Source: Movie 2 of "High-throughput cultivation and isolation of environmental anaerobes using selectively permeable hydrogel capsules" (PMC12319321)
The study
The authors trap single microorganisms in hydrogel capsules (liquid core, solid permeable shell, about 30-40 µm across), incubate them without oxygen, and test the capsules as a platform for cultivating and isolating anaerobes.

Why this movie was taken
It belongs to the feasibility tests, in which seven known strains (bacteria and methanogenic archaea) were encapsulated separately, incubated under anoxic conditions in suitable medium, and imaged under a microscope. The available caption does not name the strain; Movie 3 is cited for E. coli, so this is probably one of the other six. Single greyscale panel, apparently transmitted light with no fluorescent marker; one capsule fills most of the view, with parts of others at the edges. The printed clock runs from 0.28 s to 5.25 s over 33 frames, about 0.16 s apart if evenly spaced. Scale bar 10 µm.

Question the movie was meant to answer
What can be seen inside a capsule after incubation, and what, if anything, changes there over a few seconds?

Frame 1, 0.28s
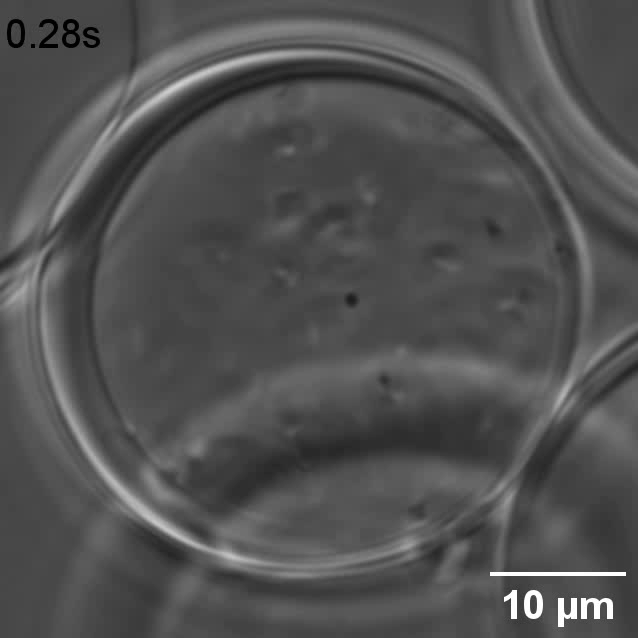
The system is a miniature anaerobic culture: microbial cells confined in the liquid core of a hydrogel capsule about 40 µm across. The solid shell should hold whole cells in while letting nutrients, dissolved gases and waste products diffuse through, so a trapped founder can divide into an isolated population that still shares the surrounding medium. The shell looks thicker on one side, probably because the core sits off-centre.

After incubation the core holds roughly one to two dozen small bodies, most about 1-2 µm long, the size of bacteria or archaea. One is a sharp, round dark spot; the others are fainter or blurred, as expected for cells suspended at different depths in a core much deeper than the focal plane. They lie apart rather than in one compact microcolony, so daughters have probably separated after division. If a single cell founded them, four or so doublings would suffice, but the starting number is not shown, and some bodies could be debris. The broad curved band across the lower core is probably an overlapping neighbouring capsule, not biomass.

Five seconds is too short for growth, so the movie mainly tests movement: swimming should give directed runs, whereas Brownian motion gives small random jitter. One frame cannot distinguish them.

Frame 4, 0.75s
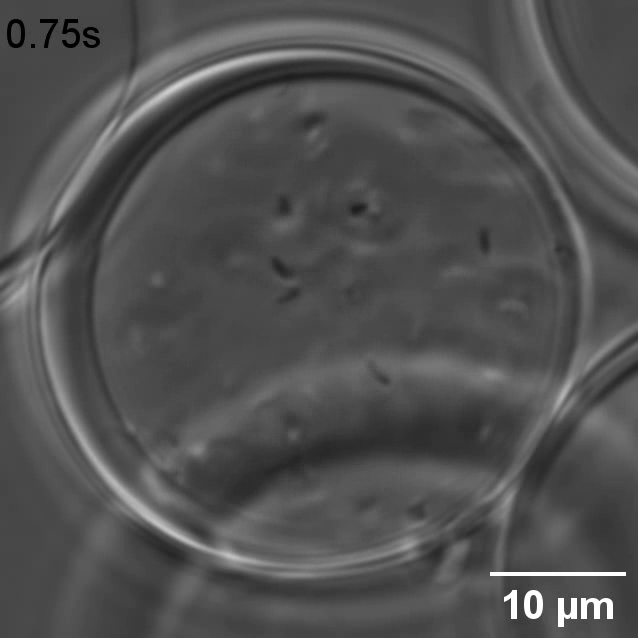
The capsule's occupants are slender rods about 2 µm long, some slightly curved, and they move and turn independently in a core that is still liquid. Beside the thin-walled side of the shell, one cell shifts by about 1 µm and swings until its full length shows. Another, over the curved band, turns from a compact spot into a rod almost in place. Two rods sharpen near mid-core, while a third, close to the shell, comes into focus and is lost again within about 0.3 s. The earlier round spot fades where it sits; a rod seen end-on that tilted or left the focal plane would do this, but so would a round cell, so its shape stays open.

The capsule itself stays still and its cells follow no common direction, which argues against drift or bulk flow. The rapid focus changes suggest swimming, but the clearest shifts and rotations are also within reach of Brownian motion for rods this size. A sustained run of several micrometres would favour motility.

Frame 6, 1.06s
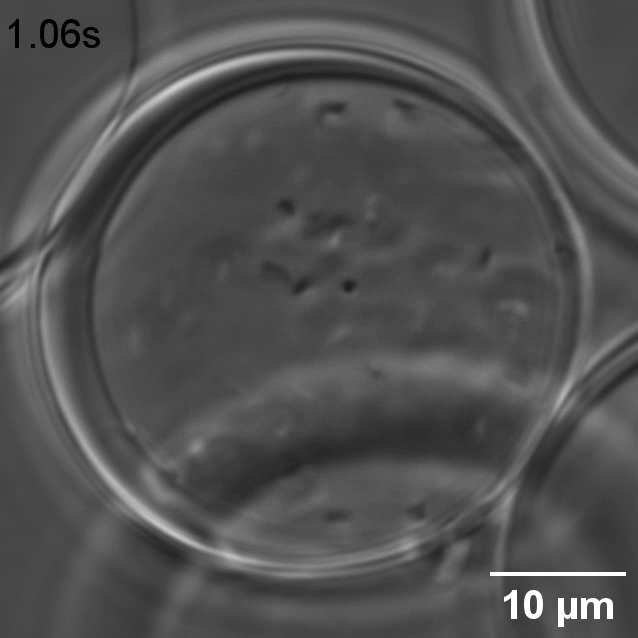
Some cells now move faster than thermal jitter readily explains, so active swimming becomes the better reading. One rod near the top of the core travels about 2 µm, edging toward the shell, and another, in the lower core, slides roughly 2.4 µm parallel to the wall. Each keeps a similar heading across both recorded steps, at roughly 6-8 µm/s if these are the same cells throughout. In water, Brownian motion would typically carry a rod this size about 0.8 µm in 0.3 s, and without a steady heading.

A swirl of the core fluid is less likely, because a neighbour near the top shifts the opposite way and a body by the lower wall stays put, perhaps stuck there. Not every cell travels: the curved mid-core rod mostly fades out of focus. The first frame's round spot, which had blurred, probably sharpens again within about 1 µm of where it began, so that cell is drifting through the focal plane or tilting rather than swimming across it. The strain therefore appears motile, presumably driven by flagella or archaella, which are not resolved here; longer tracks are needed.

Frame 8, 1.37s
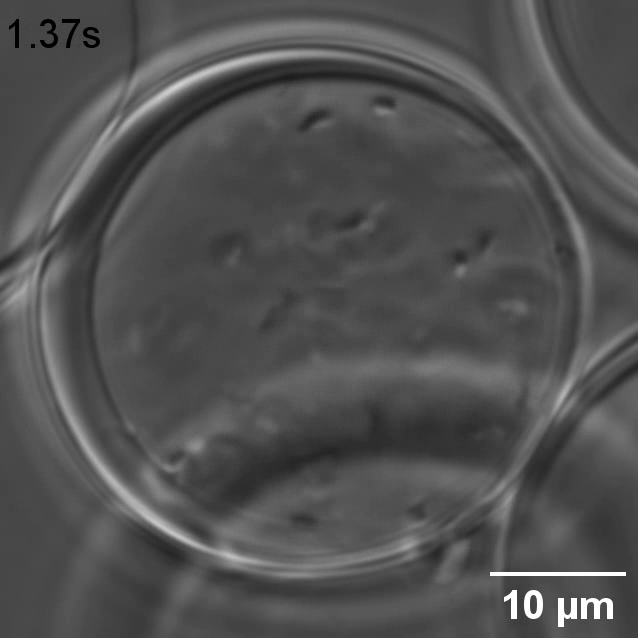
Several rods keep travelling at swimming speeds, which strengthens the case for motility. The rod in the lower core moves steadily, covering about 2.4 µm in 0.31 s (roughly 8 µm/s), several times what diffusion would typically give. Near the top, one rod slides about 1.5 µm, while its neighbour first swings almost in place, then advances about 1 µm roughly along its new long axis. Translation along the body axis is what a propelled rod should show, but one turn cannot establish a run-and-reorient pattern.

These three share a broadly common direction, so local flow deserves another look. A simple swirl would carry cells at the top and bottom oppositely, however, and a rod near the thin-walled side moves across that direction before partly reversing.

The round spots in mid-core vanish with little sideways travel, while a blurred body nearby sharpens into a full-length rod, so cells are also tilting or moving in depth. The body at the lower wall remains fixed, consistent with attachment or debris.

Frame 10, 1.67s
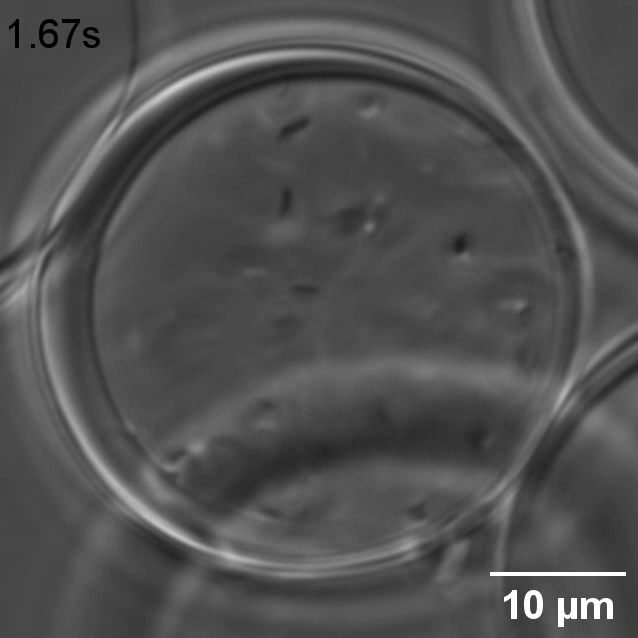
The lower-core rod now meets the test set earlier: it makes a sustained run of several micrometres. It advances another 2.6 µm or so in two similar steps (about 8.5 µm/s), bringing its run to roughly 5 µm in 0.6 s, far beyond the typical thermal displacement of about 1 µm. Its path bends steadily and stays at a nearly constant distance inside the shell, so it is probably following the curved wall, although swimming in a circle near a surface could look the same. The upper rod glides about 1.5 µm along its own axis at near-constant speed. A mid-core rod also moves lengthwise while rising or sinking into focus. These cells are probably self-propelled.

One caution remains: these three rods and the upper neighbour all head toward the thicker-walled side, so a flow contribution is not excluded. Uniform flow fits poorly, however, because a cell near the thin-walled side scarcely travels while contracting into a compact dark spot, probably by turning end-on. Another rod emerges from blur in mid-core, oriented across the shared direction. The lower-wall body stays put.

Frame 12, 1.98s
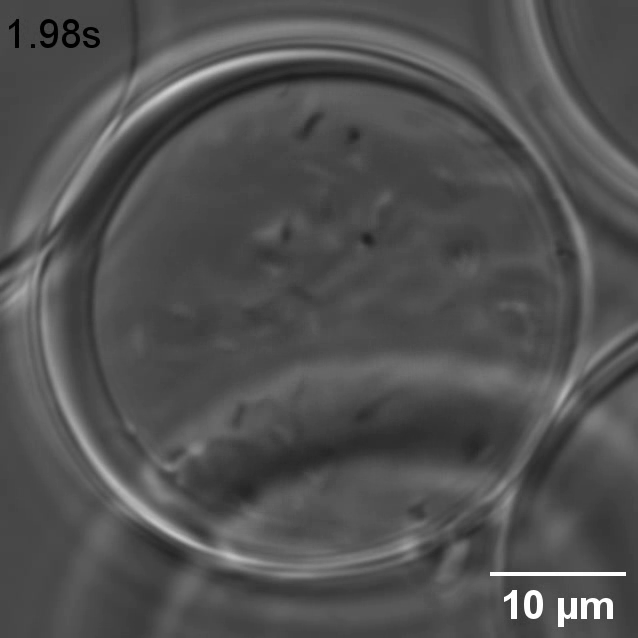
The swimmers now go separate ways, which weakens the shared-flow explanation left open earlier. The upper rod, which had been heading toward the thicker-walled side, edges on by about 0.8 µm and looks bent. Over the next 0.15 s it swings steeper and moves about 1.9 µm back the other way, if it is the same cell. Flow would not readily turn one cell around alone, so this is probably a reversal, perhaps a switch in the direction of flagellar or archaellar rotation. The bend may be natural curvature exposed as the cell rolls, or a second cell crossing it.

The rod below barely moves at first, then shifts about 2 µm lengthwise toward mid-core while losing focus. A mid-core rod instead continues about 0.8 µm toward the thicker wall before fading.

Other cells move mainly in depth: one mid-core body sharpens into a dark spot, probably end-on, while the spot near the thin wall blurs almost in place. The lower-core runner continues its wall-parallel arc for about another 1 µm, then fades, probably by leaving the focal plane; the lower-wall body stays fixed.

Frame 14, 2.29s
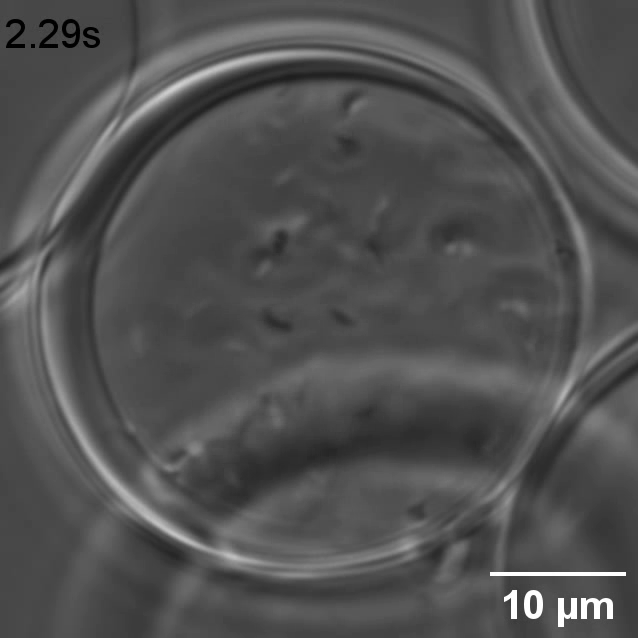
The upper rod now swims a clear return run, which supports the reversal suggested last time: it advances about 1.8 µm in each step, roughly 12 µm/s, nearly along its own axis toward the shell near the top. Two equal steps with a steady heading are what a continuously driven rod should show. A faint mid-core rod does much the same on a different heading, gliding about 3.7 µm lengthwise toward the curved band while coming into focus. A curved rod sharpens behind it on a similar heading, though its earlier blurred position is less certain.

All three share a component toward the thin-walled side, but flow still explains them poorly: two dark bodies in mid-core between these tracks shift less than about 1 µm, and a rod over the curved band only jitters out and back. Those cells may be non-swimming, pausing, or moving mainly in depth; one fades almost in place. Active swimmers and near-stationary cells therefore coexist in the same core. The lower-wall body remains fixed.

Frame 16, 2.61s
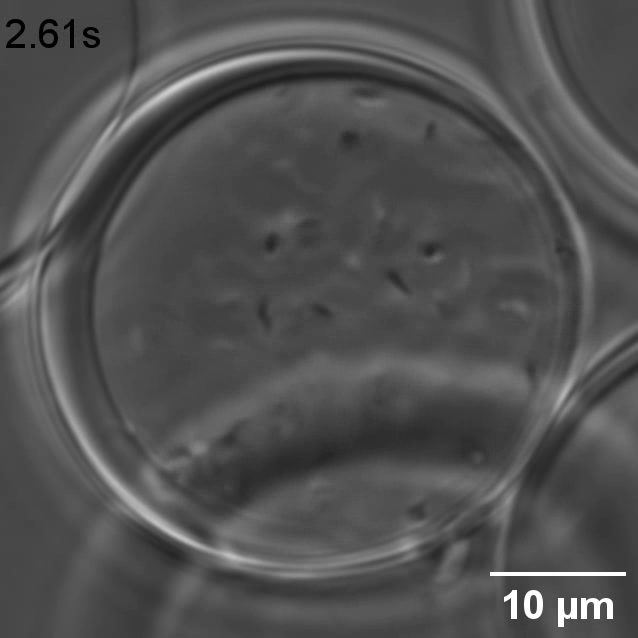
One swimmer reaches the shell and a second probably reverses, so the confining wall and the cells' own turns now both shape the tracks. The upper rod slows from more than 10 µm/s to roughly 6, then 2 µm/s, and swings until it lies along the wall near the top. Contact or fluid drag close to the shell probably aligns it, as happens with swimming bacteria near other surfaces.

The leading mid-core rod, last seen gliding toward the curved band, nearly stalls, then backs about 2 µm along its own axis. The curved rod behind it turns through an end-on view to a much steeper heading, its centre then shifting about 1.5 µm. Another mid-core rod sharpens while running about 3 µm lengthwise toward the curved band, roughly opposite to the backing rod. Such opposed movements make shared flow still less likely.

Two dark bodies only jitter by under 1 µm, and the lower-wall body stays fixed. Where the curved band meets the thin wall, another rod comes into focus while probably sliding about 1.8 µm beside the shell, so it has arrived from another depth and may be following the wall.

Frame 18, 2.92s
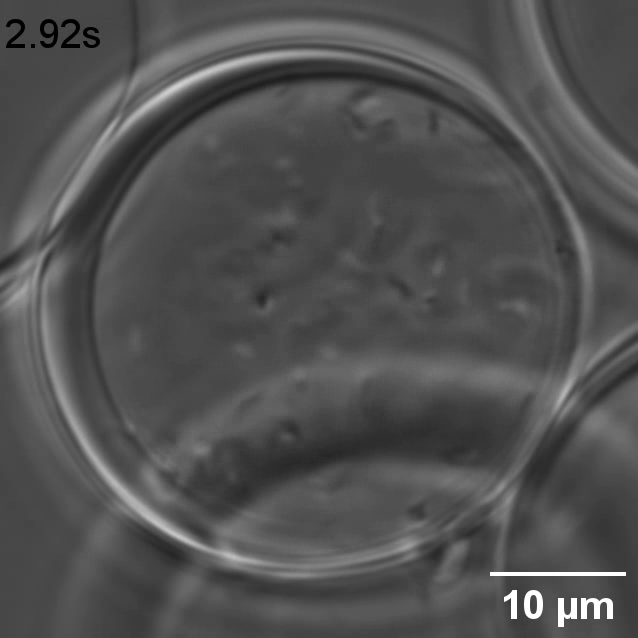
The swimmers are turning and changing depth more than running, so the in-focus population thins without any sign that cells have been lost. The clearest in-plane event is probably another reversal: a mid-core rod on the thin-walled side advances about 1.6 µm along its axis, then backs about 0.8 µm without swinging round. Starting to retrace a path without turning suits a reversing motor, though the backward step is short and an exchange with another cell at a different depth is possible.

Against the thin wall, the newly arrived rod keeps sliding, about 0.7 and then 1 µm in the same direction along the shell, and fades as it goes. The steep curved rod shifts about 1 µm, then shortens into a compact spot, probably end-on. Its neighbour fades out, and one formerly dark body becomes bright after shifting about 1 µm, as defocus would produce.

Near the top, a round body moves about 1.3 µm toward the wall-aligned rod, and several cells now lie close together there. Swimmers do gather at surfaces in other systems, but this may be a chance encounter. The lower-wall body and another beside the thin wall stay fixed.

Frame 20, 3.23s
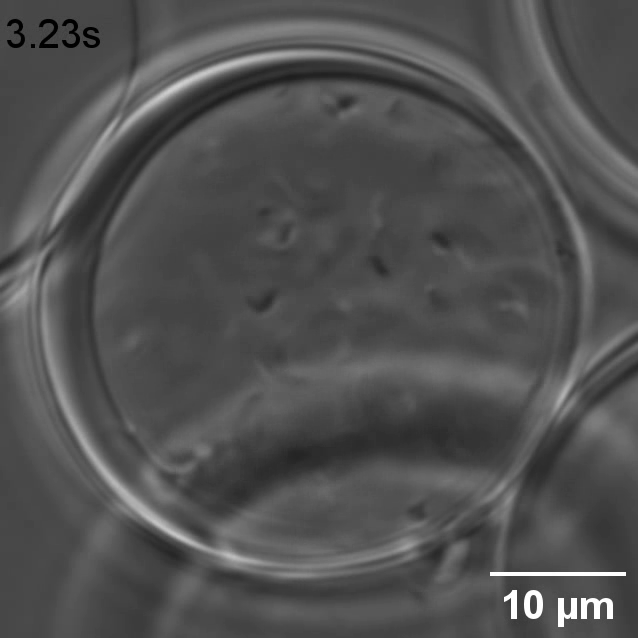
The cells are switching between swimming and near-standstill, so a single rod can supply both the "active" and "stationary" behaviour noted earlier. A mid-core rod, probably the one that began to back up last time, moves about 2.4 µm lengthwise away from the curved band along the same line, at roughly 15 µm/s. It then holds position for the next 0.15 s while swinging only slightly. Such an abrupt stop suggests a motor pause or the turning point of a reversal, although swimming in depth would also hide travel.

The rod against the thin wall does the same on its own track: it stops for one step, then moves about 1 µm back along the shell. On the thicker-walled side of mid-core, a dark body becomes round, probably end-on, then tips into a curved rod about 2 µm long as its centre shifts by less than about 1 µm each way. This supports the view that spots and rods are one cell type. The bright body nearer the thin wall becomes a dark rod again after moving almost 2 µm, as expected for a cell regaining focus.

The group near the top loosens, favouring a chance encounter. The two wall-side bodies remain fixed.

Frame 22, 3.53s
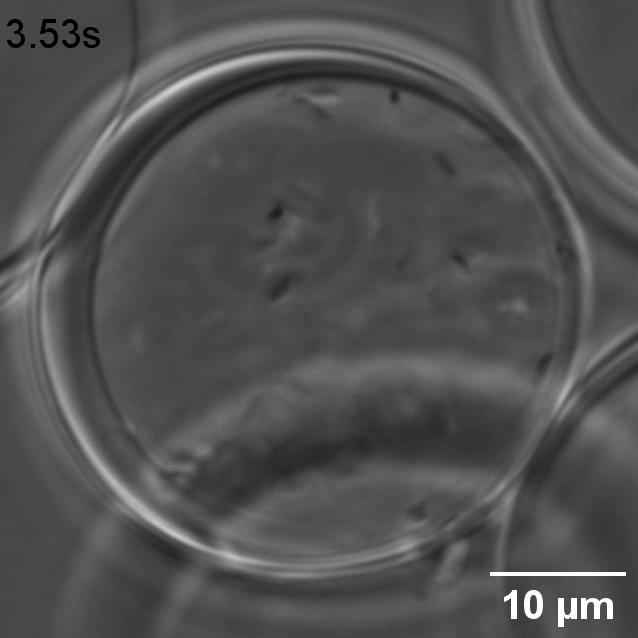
The pause seen last time now looks more like the turning point of a reversal, because the mid-core rods that could have made it are both moving back toward the curved band. The one closer to the thin-walled side travels about 2 µm lengthwise in two steps, the second longer. The other shifts about 1.8 µm, then fades after a smaller move. A brief motor pause remains possible, since which of the two paused is uncertain.

The rod against the thin wall, visible there since it came into focus, continues its return and glides about 1.8 µm back along the shell, darkening as it goes. It has now slid along the wall one way, stopped and come back, which a drifting particle would not readily do. On the thicker-walled side, the curved rod glides about 1.8 µm along its axis toward the upper core and now looks nearly straight. It has probably rolled so that its curvature faces the viewer, which makes permanent bending less likely.

Other cells mainly change depth or tilt: one near the upper shell sharpens from a smudge into a rod, and a rod touching the top wall shortens into a spot. The two wall-side bodies stay fixed.

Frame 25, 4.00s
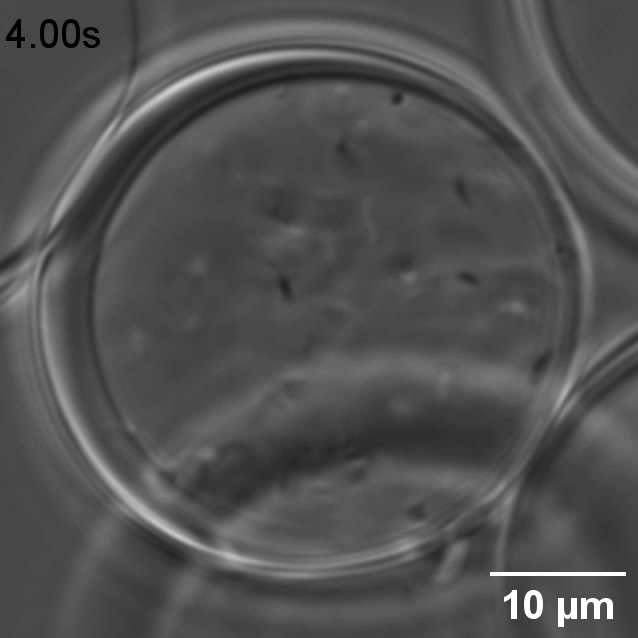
The rods alternate short runs with stops and turns, and one now parks against the shell. The rod at the thin wall ends its return glide and moves less than about 0.2 µm per step for almost half a second, stiller than even the slow bodies in mid-core, so it is probably held by the wall for a moment. A rod at the top wall is almost as still, flickering between spot and short rod, perhaps tethered by one end.

In the open core, the rod below the upper shell, on the thin-walled side, moves lengthwise toward mid-core by about 1.3 and then 1.5 µm, roughly 9 µm/s, then stops and backs by less than 1 µm. Its neighbour nearer the curved band slows over two steps, then shifts back about 0.7 µm: either another reversal beginning or simple jitter.

The curved rod toward the thicker wall ends its glide and turns by roughly 60-70° while its centre moves about 1 µm, so cells probably reorient by swinging as well as backing up. A sharp, round spot appears in mid-core, then blurs within 0.16 s with little sideways movement, as expected for an end-on cell crossing the focal plane. One rod may leave the group at the top wall, entering the core by about 4 µm in 0.3 s, though its identity is uncertain.

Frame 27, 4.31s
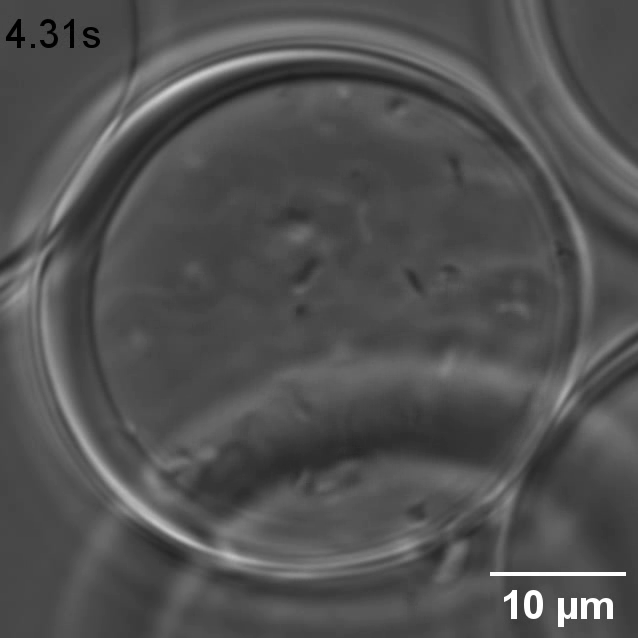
Two rods now complete reversals. The rod below the upper shell retraces about 1.8 µm along its own axis (roughly 12 µm/s) without swinging round, continuing the small backward step it had begun, then nearly stops. Backing up this quickly while keeping its heading points to a change in motor direction rather than jitter. The rod parked at the thin wall moves off again, sliding about 1.3 and then 1.2 µm along the shell in the direction it first travelled and fading as it goes; its hold on the wall was therefore temporary.

Its mid-core neighbour keeps backing by about another 1 µm, then stalls and blurs, so the earlier backward step was probably more than jitter. The rod that left the top-wall group probably continues into the core, covering almost 2 µm as it fades. Toward the thicker wall, a rod appears to swing strongly again while shifting about 1 µm per step. A dark spot then appears beside it, so an exchange between two cells is possible.

The end-on mid-core cell tips into a full-length rod 1-2 µm away. The top-wall cell still pivots almost in place, consistent with tethering; the two wall-side bodies remain fixed.

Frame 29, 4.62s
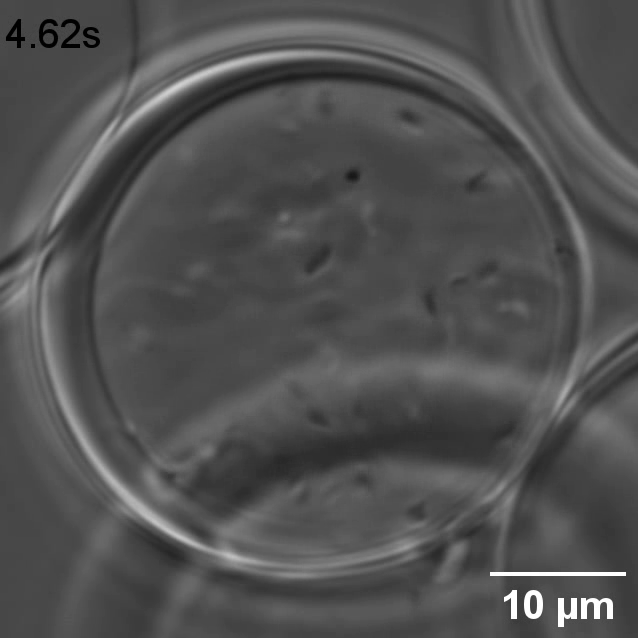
The rods are now mostly reorienting and changing depth rather than making long runs. The rod below the upper shell, fresh from its backward run, swings by about 80° while its centre shifts about 1.6 and then 0.5 µm. Some bacteria with a polar flagellum end a backward run with a turn of about 90°, called a flick (PMC8478464); this sequence resembles that, but a single example at this frame rate cannot identify the behaviour.

In upper mid-core, a faint smudge sharpens into a round dark spot with less than about 0.5 µm of sideways movement, probably an end-on rod entering focus. It lies close to where the rod from the top-wall group faded, so it may be that cell. Lower down, a spot tips into a short rod, then blurs away. Nearer the thin wall, one rod creeps toward the curved band by about 1.2 and then 0.6 µm, swinging steeper. Beside it, one apparent body resolves into two; cells separating from different depths fit far better than division on this timescale.

The top-wall cell, almost motionless for much of the past second, pivots strongly and shifts about 1 µm in each step, so whatever held it is probably giving way. The two wall-side bodies remain fixed.

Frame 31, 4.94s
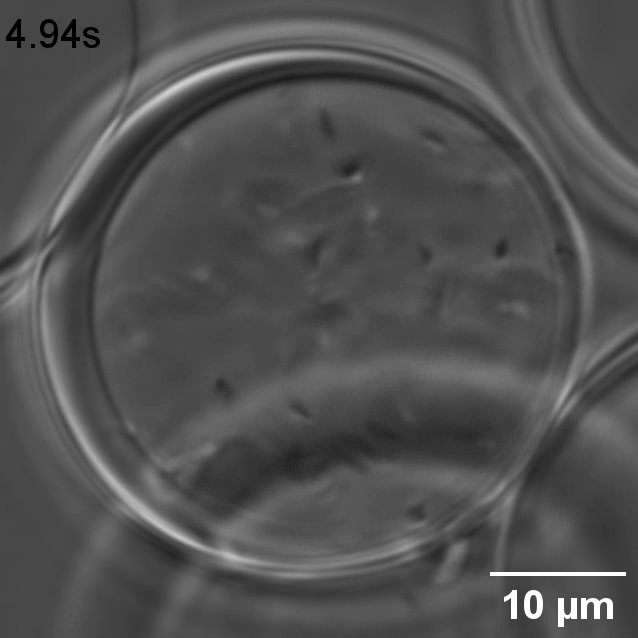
A rod in mid-core nearer the thin-walled side now makes what is probably another reversal. Having crept toward the curved band, it moves away from it by about 3.5 µm over two steps (roughly 11 µm/s overall), nearly along its own axis, fading and sharpening as it goes. Beside it, one of the two overlapping bodies advances about 0.8 µm per step while the other blurs away, which supports separate cells rather than a dividing pair.

The top-wall cell, if still the same one, now swims off, gliding about 2.2 µm lengthwise close to the shell. Its earlier near-standstill at the wall was therefore temporary: a brief attachment, or swimming head-on into the shell, would both fit.

Over the curved band, several short rods become visible where few had been distinct, while one of them slips about 1 µm back along its axis and then nearly stops. Cells are probably arriving at the focal depth there, although the dark band makes them hard to count.

Other cells mainly tilt. The round upper spot elongates nearly in place, and a mid-core rod swings steeper with shifts of about 1 µm. The rod that swung after its reversal leaves focus, while another appears toward the thicker wall. The two wall-side bodies stay fixed.

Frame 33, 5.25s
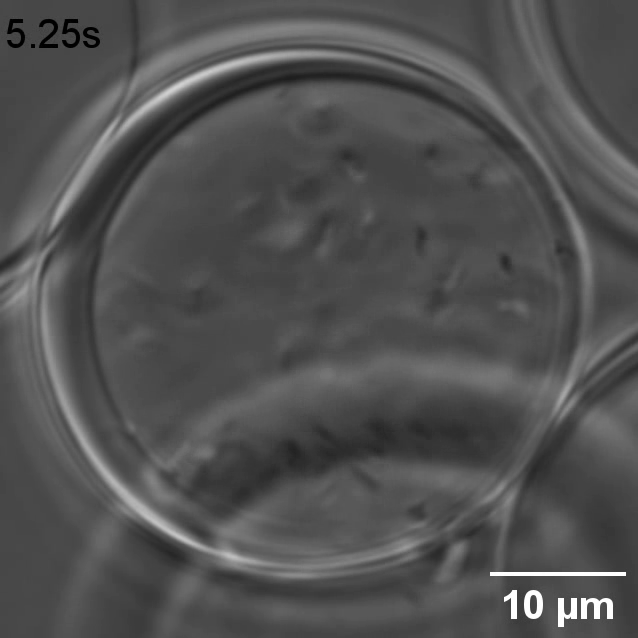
The cells end the movie as they began, mixing short swims with turns and changes in depth, so no growth appears within five seconds. The most visible change is over the curved band, where about half a dozen rods and streaks can now be picked out, probably cells that have swum to the focal depth rather than new cells. One of them slides about 0.9 and then 1.5 µm along its axis, reversing its previous slip. Nearer the thin-walled side, a mid-core rod sharpens as it advances about 1.4 µm, then nearly stops and swings upright. The rod near the upper shell blurs into a round shape almost in place, probably leaving focus.

Sustained swimming needs an intact, energised membrane or ATP to drive the motor, so at least some encapsulated cells are alive and active after incubation. The core remains fluid enough for swimming, and no cell is seen crossing the shell. The two wall-side bodies never moved by more than about 0.3 µm, so attachment, death and debris remain possible. Motility alone cannot identify the strain or distinguish bacterium from archaeon, and the tracks do not measure growth.

